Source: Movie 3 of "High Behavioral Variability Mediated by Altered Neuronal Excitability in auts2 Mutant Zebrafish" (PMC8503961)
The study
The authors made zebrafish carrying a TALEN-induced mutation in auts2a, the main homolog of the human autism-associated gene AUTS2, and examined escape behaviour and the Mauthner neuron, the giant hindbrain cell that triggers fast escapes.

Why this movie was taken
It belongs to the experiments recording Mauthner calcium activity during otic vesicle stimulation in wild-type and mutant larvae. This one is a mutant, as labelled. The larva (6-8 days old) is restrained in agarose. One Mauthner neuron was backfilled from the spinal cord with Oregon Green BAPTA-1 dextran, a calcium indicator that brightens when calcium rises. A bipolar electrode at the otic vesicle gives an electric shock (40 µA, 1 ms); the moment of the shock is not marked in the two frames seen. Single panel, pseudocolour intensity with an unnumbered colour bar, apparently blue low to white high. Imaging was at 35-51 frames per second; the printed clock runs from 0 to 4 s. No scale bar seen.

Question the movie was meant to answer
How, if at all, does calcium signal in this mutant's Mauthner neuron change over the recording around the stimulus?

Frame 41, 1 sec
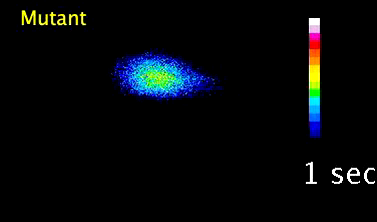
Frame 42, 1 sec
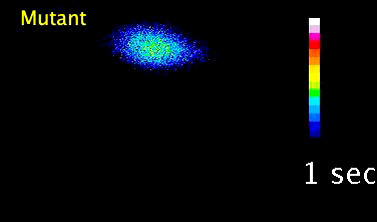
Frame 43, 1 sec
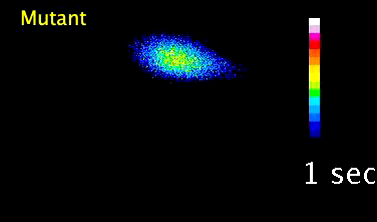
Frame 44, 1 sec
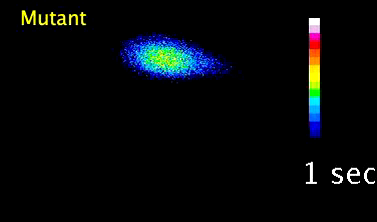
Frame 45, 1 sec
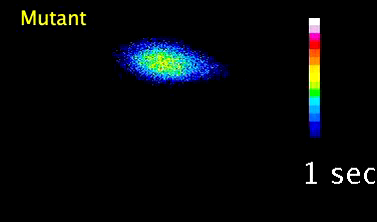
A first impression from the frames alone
The hindbrain jolts, probably at the shock, but this mutant Mauthner cell gives no spike-like calcium flash. Frames: between frames 41 and 42, just after the clock turns to 1 sec, the whole cell is displaced by most of the soma's short width. Oregon Green BAPTA-1 stays near mid-scale then and in every later sampled frame. By the earlier comparison, the wild-type soma more than doubles after a jolt with the same onset. Knowledge: other reticulospinal neurons, including segmental homologs, and the opposite Mauthner cell can drive startle movement. Inference: the larva moved without a spike in this cell, so movement and this cell's firing are separated in the mutant. Direct muscle activation by the current would look the same. The shock is unmarked, and nothing in this recording proves the dye could report a spike.

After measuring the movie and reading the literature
Mutant fish jolts while its Mauthner cell stays dim
In one trial of one mutant fish, the head jerks in the same frame as in the wild-type movie, but its giant escape neuron shows only a faint, slow brightening instead of an abrupt calcium flash.

The cause of the jolt cannot be tested here: the tail was not filmed, muscle was not blocked, this cell was not tested by axon stimulation, and there is one mutant trial.

A shock to the ear normally makes the Mauthner neuron fire and the larva bend away. The first reader saw this mutant's hindbrain jump just after 1 s while the labelled Mauthner cell stayed dim.

The jump is real. The soma moves 30 px between frames 41 and 42, more than its 18 px moment width, shifts sideways in the next frame, and largely settles within about a quarter of a second. The wild-type soma is first displaced in the same frame and reaches nearly the same distance. The paper's raster puts the stimulus at 1 s, so the shock is the likely trigger, though it is unmarked. Wild type moves again at frames 53, 58-64 and 82-84; the mutant does not.

The missing flash is also real, within a stated limit. Wild-type brightness about doubles in a few frames. Wild-type-shaped responses of 0.15 added to the mutant trace were found in 115 of 115 control windows; at 0.08 only 70 of 115 were. A normal flash is excluded, a very small one is not.

One measurement goes against 'stays near mid-scale'. The cell brightens slowly to 0.101 and stays above half of that for 77 frames, which in displayed units touches the paper's own threshold for activity. Display clipping probably exaggerates it. It resembles the slow traces which the authors call subthreshold, but its pattern, an added offset with slope below 1, differs from wild-type calcium at low levels and fits changed focus or drift better.

The authors caption the movie a failure to respond and propose that other neurons, perhaps the homologs, can move the fish later when the Mauthner cell is silent. I put a neural cause for the jolt at 50%, and direct electrical or mechanical displacement at 35%. The absence of later movements favours the second; the match in onset and size to wild type is compatible with either.

What is left as new is small: in 1 of 1 mutant trial the jolt is as prompt as wild type to within a 25 ms frame, although the model expects Mauthner-free escapes to be slow. Startle after Mauthner lesions is long known, and the nearest older paper on non-Mauthner fast escape could not be opened. Repeated shocks with high-speed tail film, with and without neuromuscular block, would decide.

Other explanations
1. Direct electrical activation of muscle or nerve, or a mechanical or electrode disturbance. For: onset within one or two frames of 1 s, one jolt, smooth relaxation, no later bouts. Against: the two-frame change of direction, which elastic recoil could also give. Untested, about 35%.

2. The cell spiked but the signal was small or slow. For: the slow rise; a fast response of 0.08 would be missed in 45 of 115 windows; mutant transients are smaller in the paper. Against: the mutant antidromic transient in Fig. 6F rises at once and decays, while this rise peaks near frame 80. About 15%.

3. Nature of the slow rise: subthreshold calcium, or focus/drift. For calcium: similar slow low traces in a mutant larva in Fig. 5C, called 'subthreshold response'. For focus or drift: pixel regression slopes are 0.91-0.96 with intercepts +15 to +18 in four windows from frame 47 to 90 (baseline slopes 0.98-1.03), whereas the wild-type cell at low calcium gives slopes 1.07-1.09; the soma also rests about 2 px away. Calcium 35%, focus or drift 65%.

4. Motion hid a flash. It could in frame 42 only; a flash lasting seconds would remain. Below 3%.

These four address different questions, so they do not sum to 100%.

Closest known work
Nearest opened: PMC8503961 (the source). Same: Mauthner calcium failure, and the proposal that movement can occur without that cell. Different: calcium and tail movement were measured in separate experiments, and Mauthner-free escapes are expected to be slow. Left as new: only the pairing of a prompt jolt and a missing flash in one recording.

PMC8640457 (opened in passages): cites goldfish work in which Mauthner lesions leave startle responses, typically at longer latency. Same principle; ablation in adults.

PMC8019725 (opened in passages): reports from Hecker et al. 2020 that ablating only the Mauthner soma does not significantly impair startle latency. Same theme; ablation.

PMC13550772 (opened in passages): Mauthner calcium responses reduced after seizures in embedded larvae; separates trials with and without a Mauthner response but embeds larvae to prevent movement.

PMC5659376 (opened in passages): homologs share auditory input with Mauthner cells; cites Kohashi and Oda 2008 on non-Mauthner-mediated fast escape, possibly closer still, but that paper was not available. Marsden and Granato 2015 and Lacoste 2015 were also unavailable, so priority is not settled.

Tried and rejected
A wild-type-like flash hidden by motion: rejected by re-centred traces and injection. Duplicated frames in the mutant soma region: none. Absolute brightness compared between movies: not valid, display scaling differs. First wild-type run failed because its colour bar lies elsewhere; fixed in a check. A sharp small step at the jolt: borderline against drift, not claimed. A rank test of ten-frame bins, p = 0.006 for the later rise: bins are autocorrelated and it cannot tell calcium from focus. My earlier use of the direction reversal as evidence for a neural movement is withdrawn: the wild type's first jolt shows no comparable reversal. Wild-type relaxation not compared, as later movements interrupt it.

